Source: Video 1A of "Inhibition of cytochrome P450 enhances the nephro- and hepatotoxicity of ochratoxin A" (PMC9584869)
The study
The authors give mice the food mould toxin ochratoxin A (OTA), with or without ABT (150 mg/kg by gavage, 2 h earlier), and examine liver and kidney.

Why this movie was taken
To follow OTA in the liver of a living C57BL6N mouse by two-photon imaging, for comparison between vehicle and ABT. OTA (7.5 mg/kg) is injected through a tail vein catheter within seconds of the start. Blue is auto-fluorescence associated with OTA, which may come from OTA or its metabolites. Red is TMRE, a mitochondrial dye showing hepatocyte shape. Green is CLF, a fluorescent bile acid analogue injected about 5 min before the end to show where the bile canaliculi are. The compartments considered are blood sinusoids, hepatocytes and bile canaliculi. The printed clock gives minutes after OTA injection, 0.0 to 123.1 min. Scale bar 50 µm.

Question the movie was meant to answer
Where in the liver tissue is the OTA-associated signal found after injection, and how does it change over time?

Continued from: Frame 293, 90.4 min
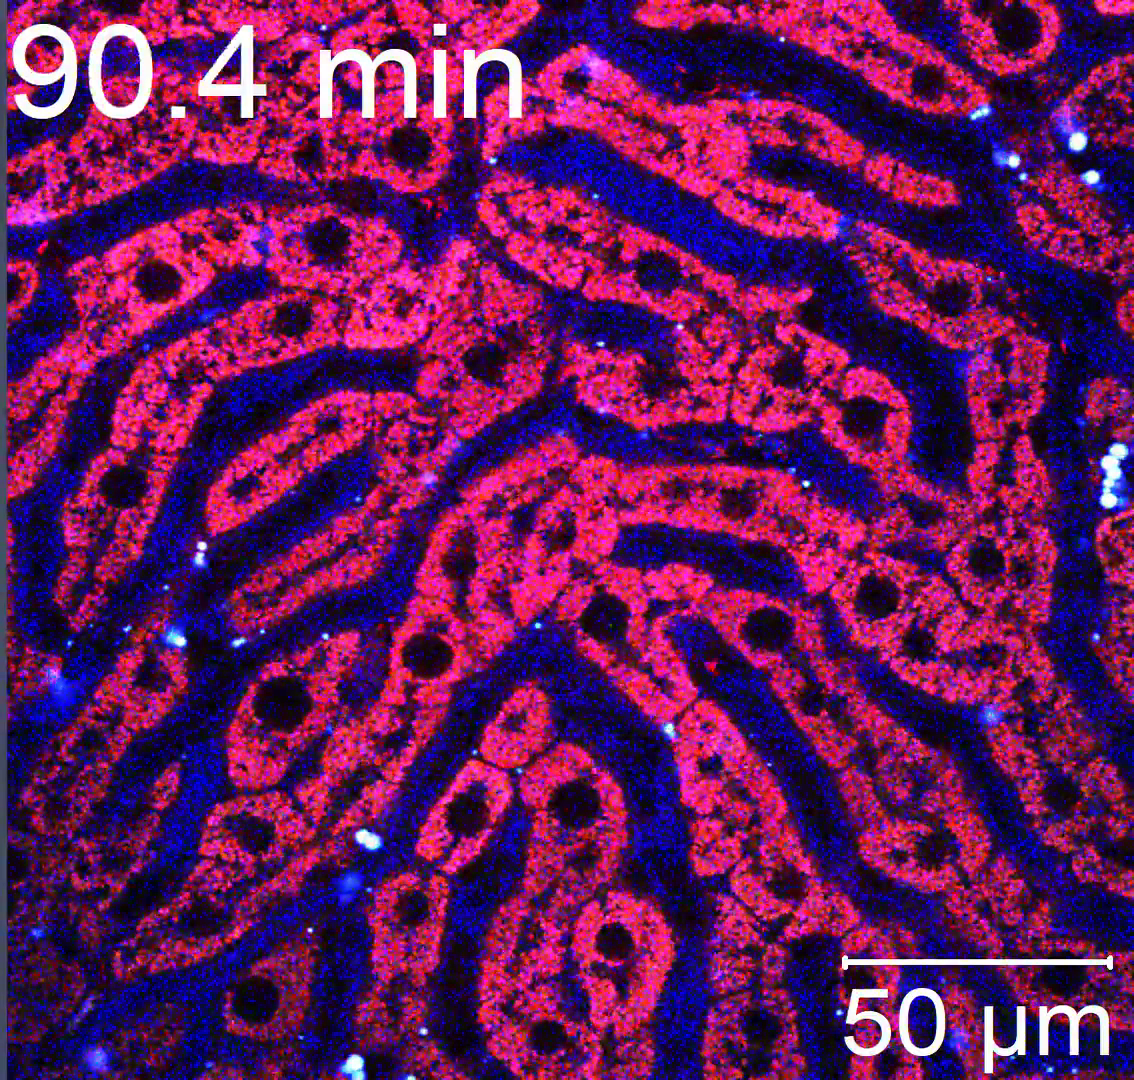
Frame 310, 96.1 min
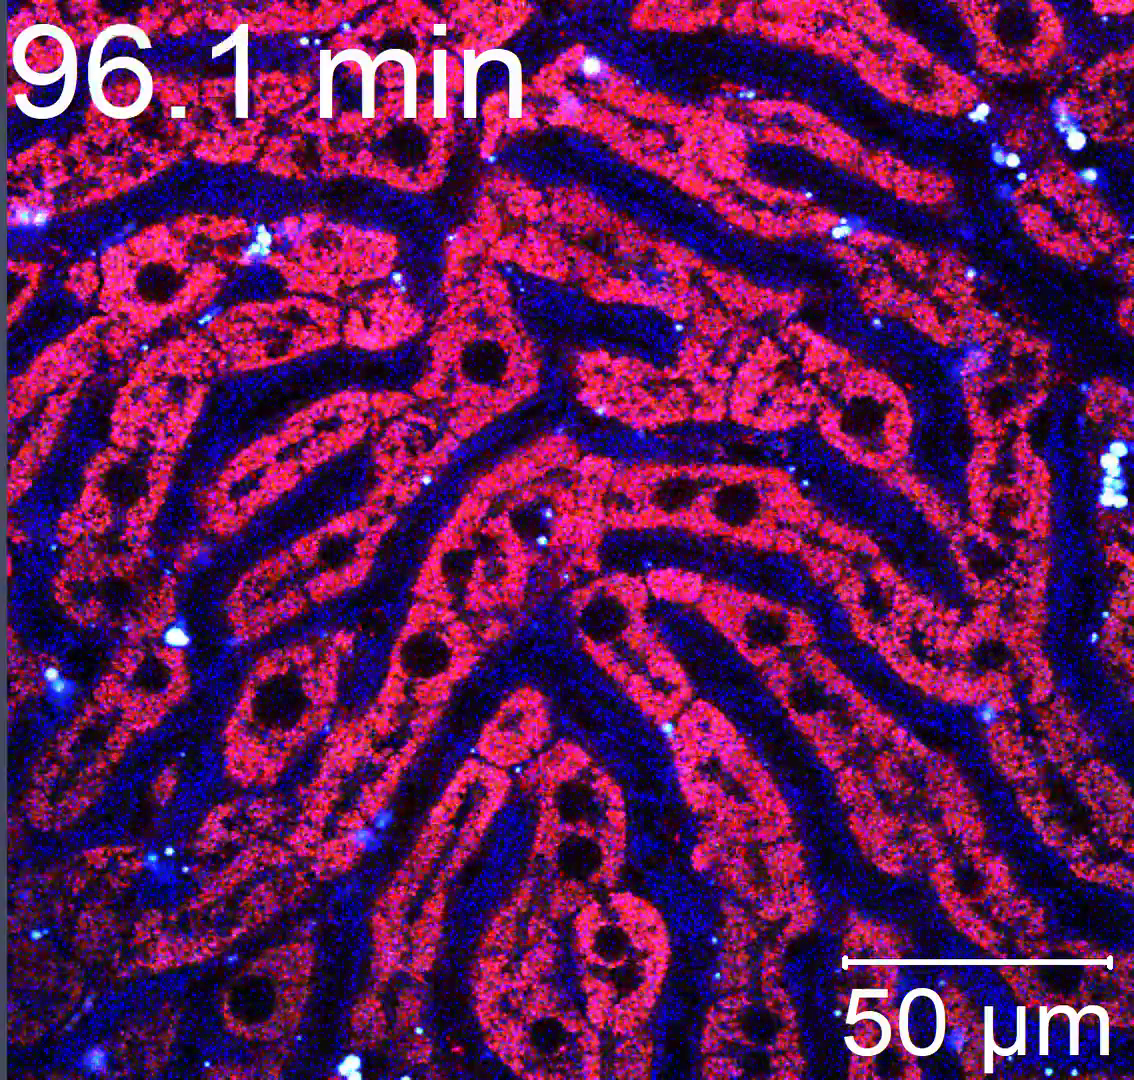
Blood remains OTA's main visible compartment at 96.1 min, and flow continues to redistribute it. The curved sinusoid left of centre is labelled almost across its width at 91.4 min but has a dark core again by about 93 to 94 min, while the broad upper sinusoid also loses its nearly full labelling. Red cells probably displace labelled plasma in both. Many sinusoids look dimmer at 96.1 min, but the depth shifts after 95.1 min, so this cannot be taken as clearance.

That shift replaces the diffuse OTA-channel patch at the upper-left seam with a cluster of intense spots, as at 66.8 min. Their repeated return at this site strengthens the case for a resident stellate or Kupffer cell rather than accumulating bile.

Hepatocytes retain TMRE. The TMRE-poor lines midway through several plates, probably partly canalicular, show no clear OTA enrichment, so neither secure hepatocyte uptake nor biliary export is visible.

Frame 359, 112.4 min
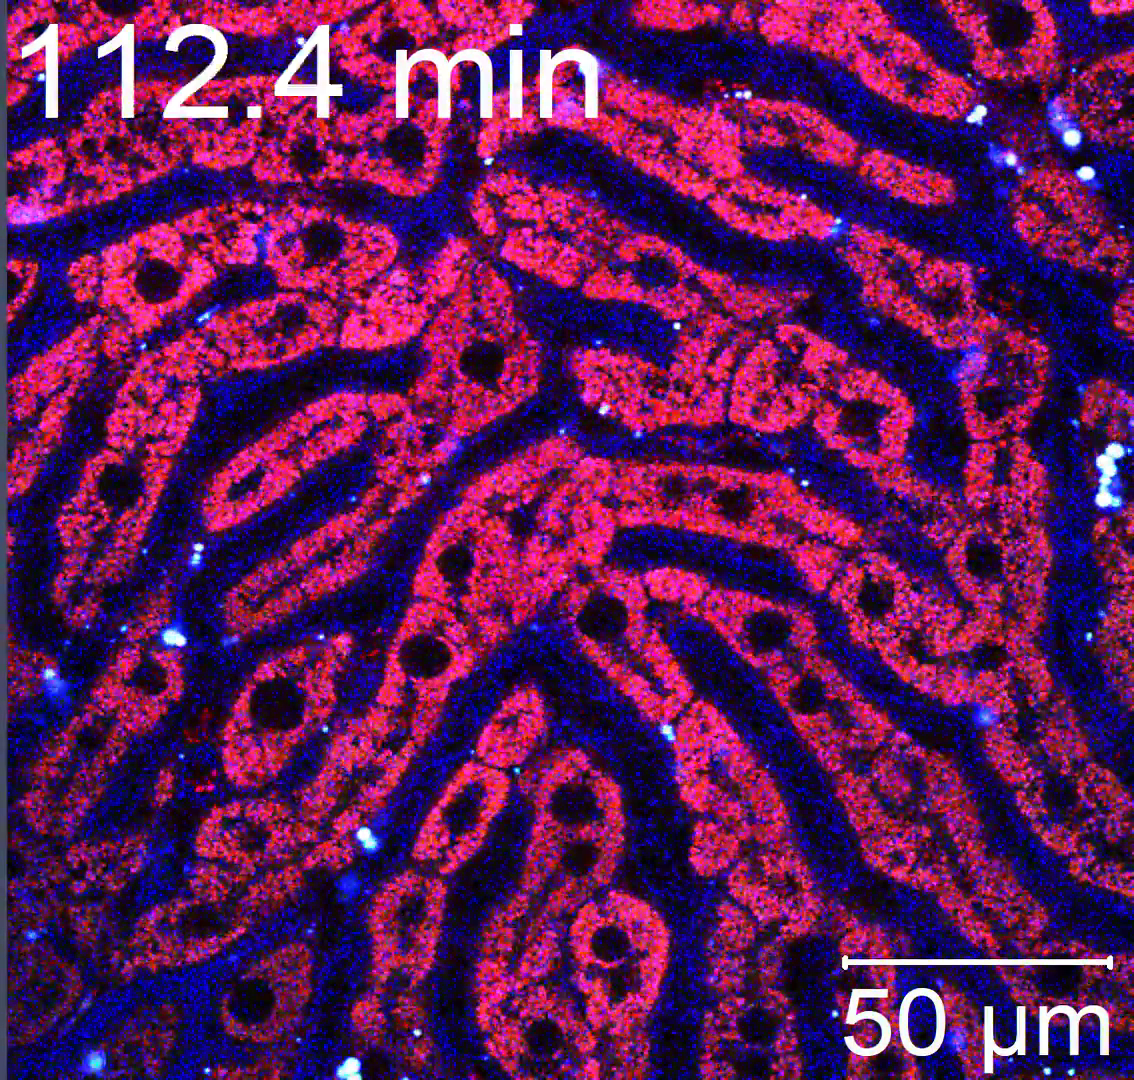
Blood still carries most of the visible OTA at 112.4 min, but it is slowly losing it. The dimming seen at 96.1 min has not reversed, and in matched planes the signal above the pre-injection level is about a quarter below the early plateau, in every part of the field. Slow distribution to other organs and excretion could both contribute. Flow continues to shift red cells within the network: the sinusoid junction above the centre is labelled almost across its width at 104.4 min, then regains dark streaks by 107.1 min. Small TMRE-positive bodies at changing sites in the sinusoids are probably leukocytes or platelets in transit, with no sign of build-up at one place.

At the upper-left seam, a narrow OTA-channel patch replaces the intense spots by 98.8 min and stays confined there, while nearby nuclei come into view; this remains best explained by depth.

Hepatocytes show no secure OTA gain, and their TMRE has slipped by about a tenth while the mitochondrial CLF-channel signal has more than doubled. Borders between them stay mostly dark, with CLF itself not yet visible, so nearly two hours of exposure has produced no detectable canalicular OTA. Slow transport matched by rapid removal could still go unseen.

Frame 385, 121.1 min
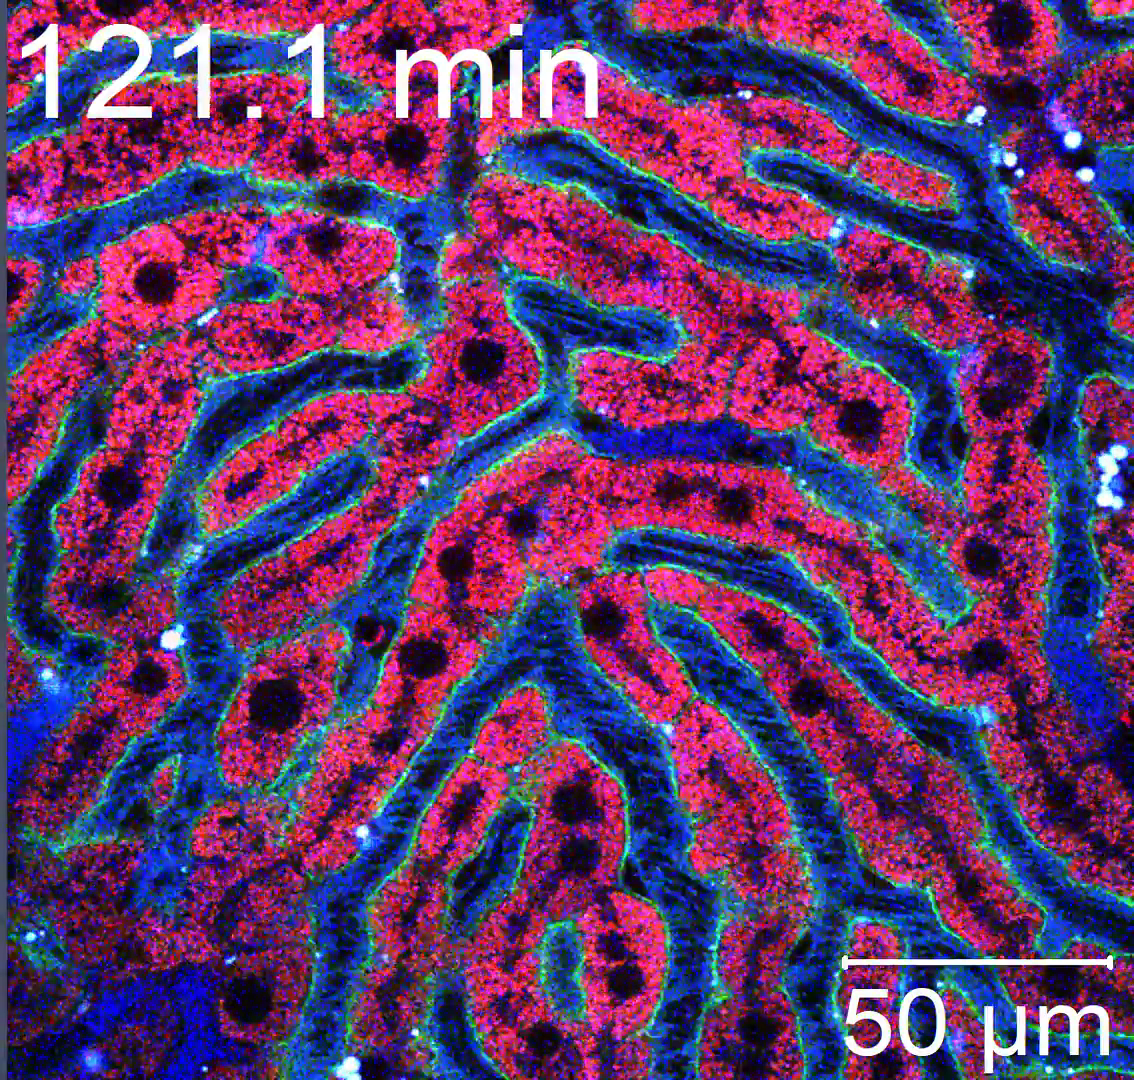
The blood has now delivered CLF, and hepatocytes are only beginning to meet it. Sinusoids carried no CLF through 120.8 min, but most contain it by 121.1 min. The bile acid analogue forms a sharp rim between blood and TMRE-labelled hepatocytes, probably in the space of Disse and at the microvillous sinusoidal membrane, where organic anion carriers take it up. Hepatocyte interiors show little added CLF over their slowly risen mitochondrial background, and no bright canalicular network has formed, so canaliculi are still not securely mapped.

A few segments, including one near the centre and one at the lower right edge, carry OTA signal almost uniformly with little CLF. They probably hold slow, red-cell-poor plasma not yet reached by the bolus.

OTA had stayed mainly in blood, falling slowly by about a quarter from its early plateau by 120.8 min. The sinusoids' OTA-channel signal then jumps by nearly half at 121.1 min, while hepatocyte signal in that channel and TMRE hardly change, so a general rise in sensitivity is unlikely. CLF overlap probably contributes, and the injection may have flushed in leftover OTA. Hepatocytes retain most of their TMRE, and their mutual borders show no OTA enrichment.

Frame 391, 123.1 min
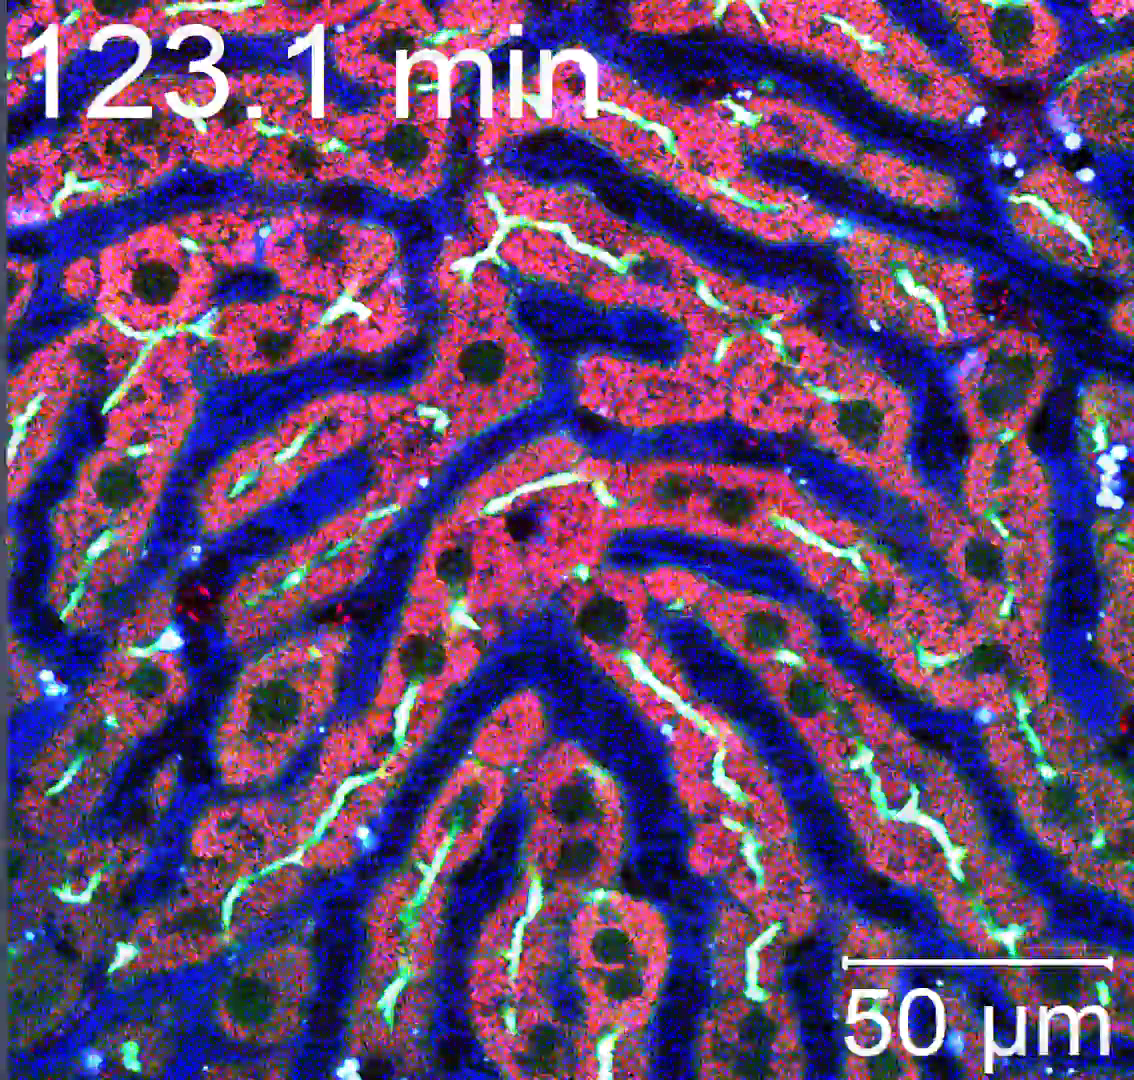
Hepatocytes are now moving CLF from blood to bile. Faint canalicular segments appear by 121.4 min, about 20 seconds after CLF entered the sinusoids, while the sinusoidal rims persist; the network is distinct by 121.8 min and brightens further as CLF leaves the blood. By 123.1 min the rims have largely gone, while cytoplasm and even nuclei show a faint CLF haze, evidence of passage through the cells. CLF is known as a substrate of OATPs and MRP2 but not of Ntcp (PMC11579514), so Oatp-type uptake and Mrp2 export probably concentrate it in the narrow canaliculi.

The branching canaliculi follow the middle of many plates, confirming that several earlier TMRE-poor lines marked their sites. Those sites showed no OTA enrichment over neighbouring cytoplasm at any earlier time. They now brighten in every channel, TMRE's included, so intense CLF spilling over explains their OTA-channel signal better than sudden export.

OTA-channel signal in the sinusoids stays at its raised level while more than half of the CLF leaves them. Overlap therefore cannot fully explain the rise; OTA flushed from the injection line or a changed red-cell fraction may contribute. Vectorial transport works while most visible OTA stays in blood, though slow OTA uptake or export remains possible.

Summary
Hepatocytes stand in plates between sinusoids, take up solutes from blood, and can export them into canaliculi between neighbouring cells. At 0.0 min the sinusoids were dark and hepatocytes held TMRE, with weak, probably native signal in the OTA channel. OTA arrived with the blood at 0.4 min and filled the visible network by 0.7 min. The blood signal dropped by about a tenth within the next minute or so, held a plateau past 16 min, then fell slowly; by 120.8 min it was about a quarter below that plateau. Albumin binding probably explains why so much remained. Shifting red cells probably caused the local fluctuations, while changes in depth explain the appearing and disappearing nuclei. Hepatocytes showed no secure OTA gain. Their CLF-channel signal more than doubled before any CLF arrived, in a mitochondrial pattern, while TMRE fell by about 13%. CLF was in most sinusoids by 121.1 min and in faint canaliculi by 121.4 min. By 123.1 min it was strongly concentrated there, showing that blood-to-bile transport worked even though OTA had not visibly followed that route.

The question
The movie answers partly. OTA-associated signal is mainly in sinusoidal blood: absent at 0.0 min, present at 0.4 min, throughout the network at 0.7 min, and still there, slowly weakening, at 120.8 min. The canalicular sites mapped by CLF showed no OTA enrichment over neighbouring cytoplasm at any earlier time, and hepatocytes gained only about 6%, in step with the blood, which out-of-focus plasma could explain. Very low uptake or export could still be hidden. With CLF present, overlap prevents judging OTA in canaliculi. Signal cannot separate OTA from its metabolites. The paired movie shows a similar arrival and slow loss from blood, but one unlabelled movie per condition cannot establish an effect of ABT.

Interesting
1. Hepatocytes moved CLF into canaliculi within about 20 seconds of its reaching the sinusoids, yet OTA stayed mainly in blood for two hours. Limited free OTA could explain this better than failed transport: in other work, mice lacking albumin moved OTA rapidly into bile (PMC9525345). The contrast is clear, the cause only probable here. Measure free and bound plasma OTA, collect timed bile, and compare mice lacking Oatp carriers.

2. Before CLF, hepatocyte mitochondria brightened more than twofold in the CLF channel, a change absent from the paired movie. Oxidised flavins, conversion of TMRE by light or by P450, or an OTA metabolite could each cause it; blue-shifted products are known for other illuminated dyes (PMC11543600). Confidence is high in the rise, low in the cause. Test with TMRE alone, OTA alone, reduced laser dose, and each with and without ABT, using spectral and lifetime imaging.

3. Blood OTA-channel signal jumped by nearly half as CLF arrived and stayed raised while more than half of the CLF left the sinusoids. Leftover OTA flushed from the injection line is one guess; a lower red-cell fraction is another. Confidence is high in the jump, low in the cause. Inject saline or CLF through a fresh line, and sample plasma before and after.

